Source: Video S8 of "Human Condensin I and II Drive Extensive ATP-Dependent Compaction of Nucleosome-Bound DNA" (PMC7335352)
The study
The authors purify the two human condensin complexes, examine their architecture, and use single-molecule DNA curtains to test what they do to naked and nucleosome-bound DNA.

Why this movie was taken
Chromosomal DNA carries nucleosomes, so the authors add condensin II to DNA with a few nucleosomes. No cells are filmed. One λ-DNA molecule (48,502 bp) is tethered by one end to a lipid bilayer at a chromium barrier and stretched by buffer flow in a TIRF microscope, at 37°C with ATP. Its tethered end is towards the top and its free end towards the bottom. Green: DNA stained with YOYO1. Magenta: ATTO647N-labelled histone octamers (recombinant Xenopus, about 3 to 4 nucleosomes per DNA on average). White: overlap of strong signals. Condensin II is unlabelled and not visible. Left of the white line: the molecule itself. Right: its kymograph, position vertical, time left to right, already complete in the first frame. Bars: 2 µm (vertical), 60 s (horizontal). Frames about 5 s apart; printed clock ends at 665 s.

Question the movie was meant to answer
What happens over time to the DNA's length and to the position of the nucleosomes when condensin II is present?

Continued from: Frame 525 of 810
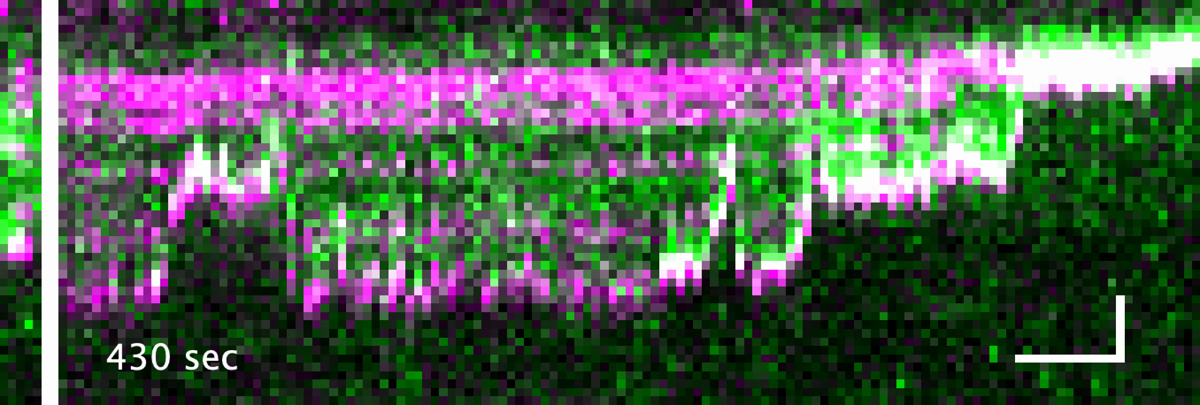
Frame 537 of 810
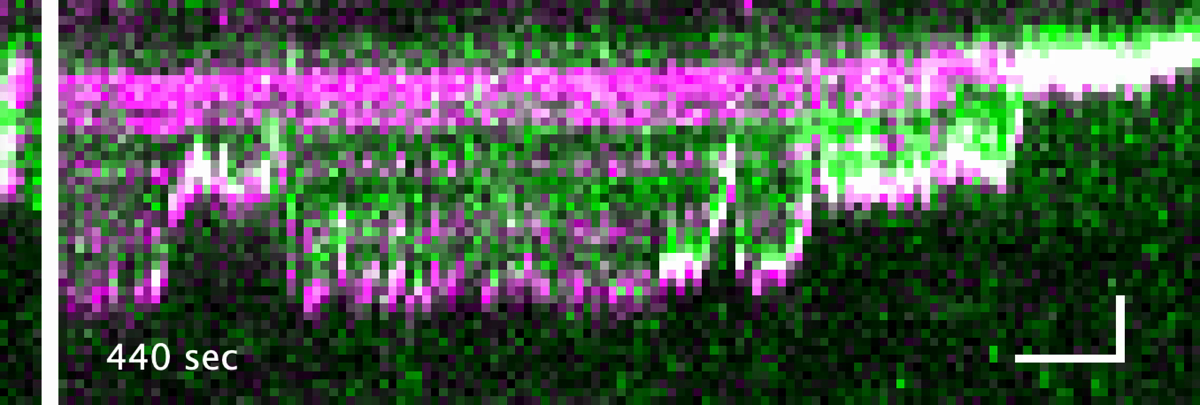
Condensin II is now shortening the DNA steadily and faster than in the 375–390 s episode. The distal histones move about 0.9 µm toward the tether by 435 s and a further 1.1 µm by 440 s, ending roughly 3 µm beyond the tether-proximal ones, which shift only slightly toward the tether. This averages about 0.2 µm/s, or at least 0.6 kb/s if the DNA taken up was almost fully stretched. A growing loop, or more than one acting together, would explain such progressive uptake against flow; added bridges remain possible.

The order of uptake differs from the previous round. By 435 s the outer intermediate nucleosome has joined the distal histones in one signal while the inner one stays in place, so the end cluster has probably swallowed the DNA between outer and distal nucleosomes. By 440 s that combined cluster lies only about 1.2 µm downstream of the inner one, with YOYO1 strong along the whole stretch between them. The cluster took in a nucleosome without visibly stalling.

No histone signal is left at the former distal position, so the nucleosomes are carried along.

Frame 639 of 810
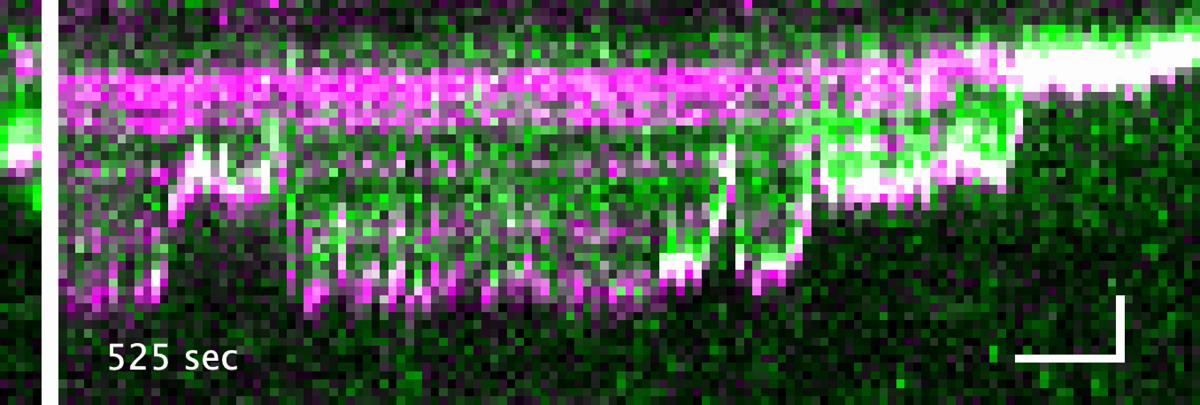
Condensin II now holds the compaction instead of losing it. By 450 s the distal cluster has slipped back about 0.3 µm, but it then broadly keeps its place until 505 s, apart from a brief inward shift at 500 s, despite flow drag. By 510 s the distal histones move toward the tether again, about 1 µm in all by 525 s. This hold is slightly longer than the first and ends in further shortening rather than release, so several condensin II complexes or attachments may now share the load.

YOYO1 is bright over about 2.5 µm upstream of the distal histones. The inner intermediate nucleosome often remains visible within this stretch, about 1.2 µm from the distal ones, so the gathered DNA is probably strung out as separate clumps or a flow-stretched loop.

The tether-proximal histones drift roughly 0.6 µm toward the tether by 525 s, and their signal, about 1.5 µm long until 515 s, shortens to about 1 µm by 525 s. DNA close to the tether is thus shortening too, because the gathered molecule presents less drag or because condensin II now acts there; loss of a proximal histone could also narrow the signal. Distances between histone groups therefore understate total shortening.

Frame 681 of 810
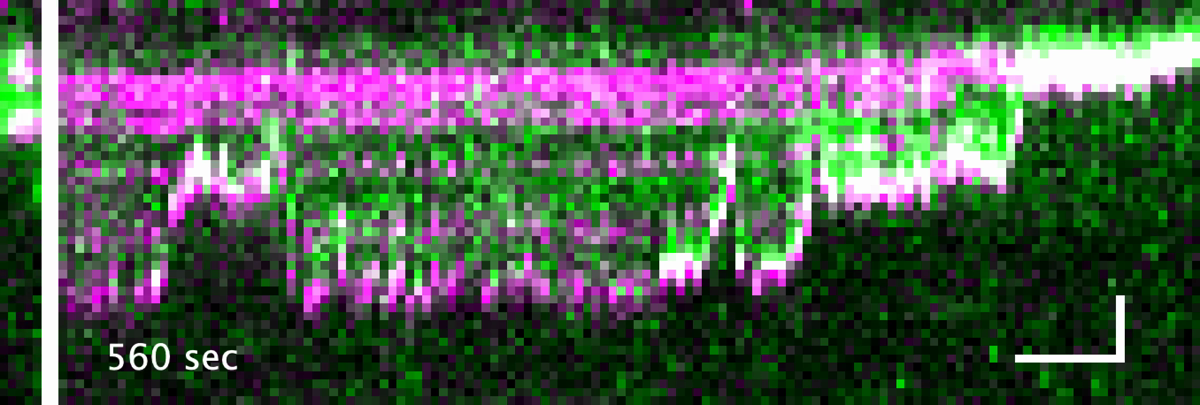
Condensin II holds the DNA for another 25 s, giving a little, then shortens it sharply. From 525 to 550 s the distal histones creep outward by about 0.6 µm, to roughly 3.3 µm beyond the tether-proximal ones, so the new gain made by 525 s is partly lost to flow. They then jump in by about 0.9 µm at 555 s and 0.7 µm at 560 s, ending only about 1.6 µm away, with nothing left at their former place. The proximal histones barely move, so the DNA between the two groups has been taken up: at least 4.5 kb in 10 s, or 0.45 kb/s or more.

During the hold, YOYO1 upstream of the distal histones remains strong, so the gathered DNA is not released while the end slips. A loop that finally overcame drag, or bridges joining several clumps, could both explain the jump.

YOYO1 also increasingly overlaps the proximal histones, so gathered DNA is probably nearing the tether, where tension once kept it straight. Both histone groups remain bright, with no sign of wholesale nucleosome loss.

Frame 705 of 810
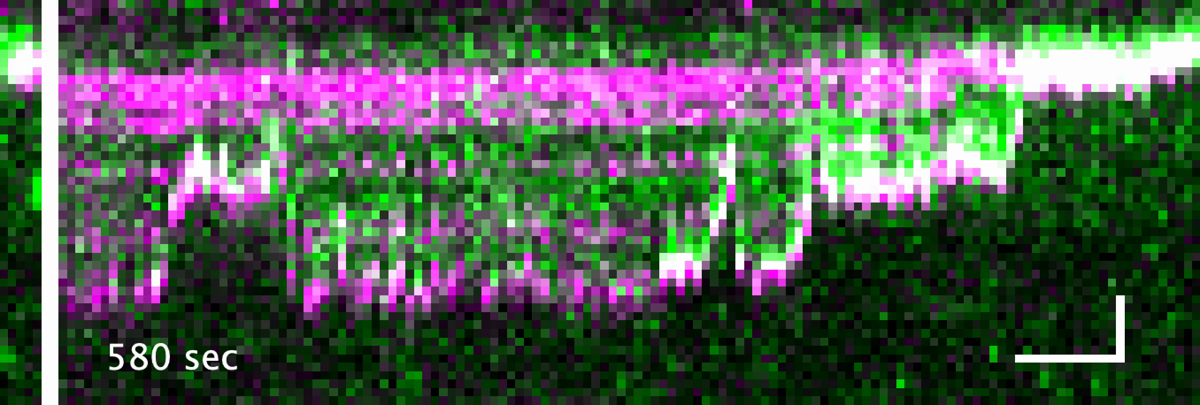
Condensin II now joins the two ends of the histone-marked DNA into one compact body beside the tether. Between 560 and 565 s the downstream edge moves about 1.3 µm toward the tether, and the distal histones can no longer be told apart from the proximal ones. If that DNA was nearly stretched, at least 4 kb was taken up in 5 s, roughly 0.8 kb/s. Loop growth could do this, as could bridging between two clumps already close together.

Tension near the tether should normally resist uptake, but a compact molecule probably catches less flow, so each gain eases the next. The cluster then holds through 580 s without the rebound seen at 395 s; a slight tightening at the end is within flicker. Many attachments, low drag or both could stabilise it.

Strong histone signal still overlaps YOYO1, so nucleosomes were gathered with the DNA rather than cleared from it. The overlap is too bright to count them or exclude partial loss or short-range sliding.

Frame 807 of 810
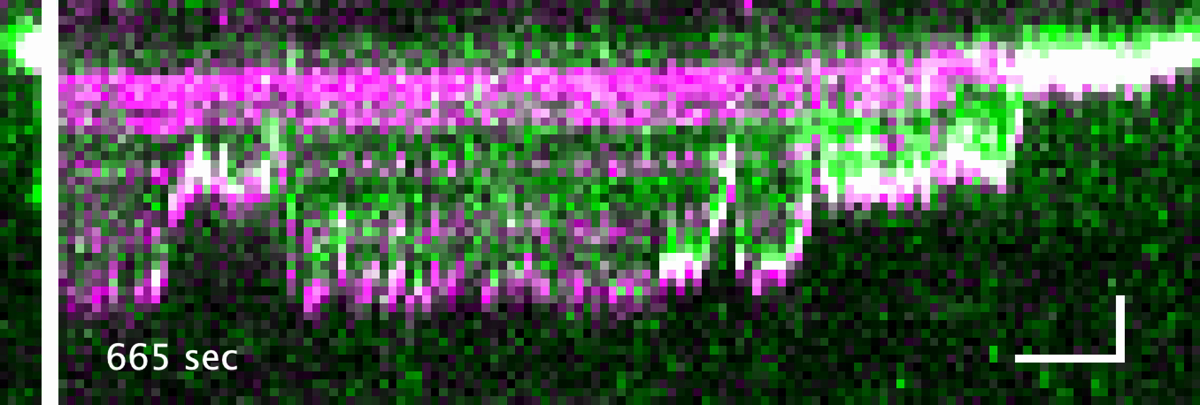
Condensin II keeps nearly the whole λ-DNA gathered beside its tether and probably draws in a little more. The compact body holds its place through about 635 s, then moves roughly 0.5 µm toward the barrier by 665 s. If that segment was still well stretched, this is about 1.5 kb in 30 s, much slower than the jump at 565 s. Little free DNA may remain near the tether, or this short stretch may simply be relaxing as drag falls.

The 100 s without a rebound is the longest stable compact state here and fits many attachments, low drag or both. Strong histone signal still overlaps YOYO1, with none left downstream, so most nucleosomes stayed with the DNA. The histone signal does weaken by about a fifth after 580 s while YOYO1 changes little. Bleaching, tighter packing under saturation or loss of some histones could each explain this.

This molecule therefore shortened in steps, twice reversed, then collapsed, its nucleosomes carried along without visibly blocking compaction. Other work likewise reports that human condensins compact nucleosome-bound DNA (reviewed in PMC7609036). Loop extrusion fits the progressive phases, but bridging, and the need for ATP, remain untested here.

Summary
Condensin II is an ATP-driven SMC complex that can gather DNA, while buffer flow pulls against it, most strongly near the tether. The λ-DNA began extended to about 8 µm, half its contour length, with its distal nucleosomes about 6 µm beyond the tether-proximal ones and probably at least two fainter ones between, near 2.4 and 4.4 µm. Between 55 and 75 s the loose end was drawn in to about 2.5 µm. It wavered there until 125 s, then ran out to nearly full length within one 5 s step.

The DNA then stayed extended for over 200 s. A compact cluster formed at the end by 350 s. From 370 to 390 s the molecule shortened again, probably mainly by uptake between the two intermediate nucleosomes, but most of that DNA slipped free by 395 s. A third round began near 425 s, reached about 3 µm by 440 s and held despite small slips. By 565 s the DNA had collapsed beside the tether, where it stayed and tightened slightly until 665 s. Several attachments, lower drag on the compact DNA, or both probably explain why this last state lasted. Loop extrusion fits the progressive phases, but no loop is resolved.

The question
The DNA shortens in steps, lengthens again twice, then shortens almost completely. The distal nucleosomes move toward the tether with the gathering DNA (frames 63–99 and 447–537). After each release the distal and intermediate nucleosomes reappear close to their old places (frames 165–201 and 483), within about 0.3 µm for the intermediates, so they were carried rather than visibly pushed along or stripped. All histone groups finally merge with the DNA cluster (frames 681–807).

For this one molecule, the movie answers clearly for DNA length and for the nucleosomes' overall movement. It answers only partly for nucleosome fate: the final histone signal weakens by about a fifth, which saturation and bleaching make hard to interpret, and short-range sliding is unresolved. Without ATP-free or condensin-free controls, it cannot establish the mechanism.

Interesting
1. Quiet holds at the end precede shortening (350–370 s and 410–420 s), but the DNA is not always taken up at the held end. From 370 to 385 s the two intermediate nucleosomes approach each other while the outer one keeps its distance from the distal histones; from 425 to 435 s the outer one is swallowed by the end cluster instead. Condensin II may therefore act at more than one site. Confidence: moderate, because the intermediate signals are faint. Test: label condensin II and see how many complexes bind, and where, in each round; compare ATP with ATPase-dead mutants.

2. Release outpaces uptake, and at 395 s it is partial. The intermediate nucleosomes regain their extended spacing while the end cluster persists, so one attachment probably failed and another survived, although rapid rebinding is possible. In other work, yeast condensin stayed on DNA after forced decompaction and compacted it again (PMC5709735). Confidence: high for the partial release, moderate for which site failed, low for how. Test: vary flow force, follow labelled condensin through releases, and wash out free protein.

3. Gathered DNA lies mostly on the tether side of the distal nucleosomes (frames 447–681). This could mean one-sided uptake toward the tether, a second site upstream, or simply that little DNA lies beyond those nucleosomes. Confidence: good for the arrangement, low for one-sidedness. Test: place nucleosomes at known sequences, mark the free end, and stretch doubly tethered DNA with sideways flow to see loops.

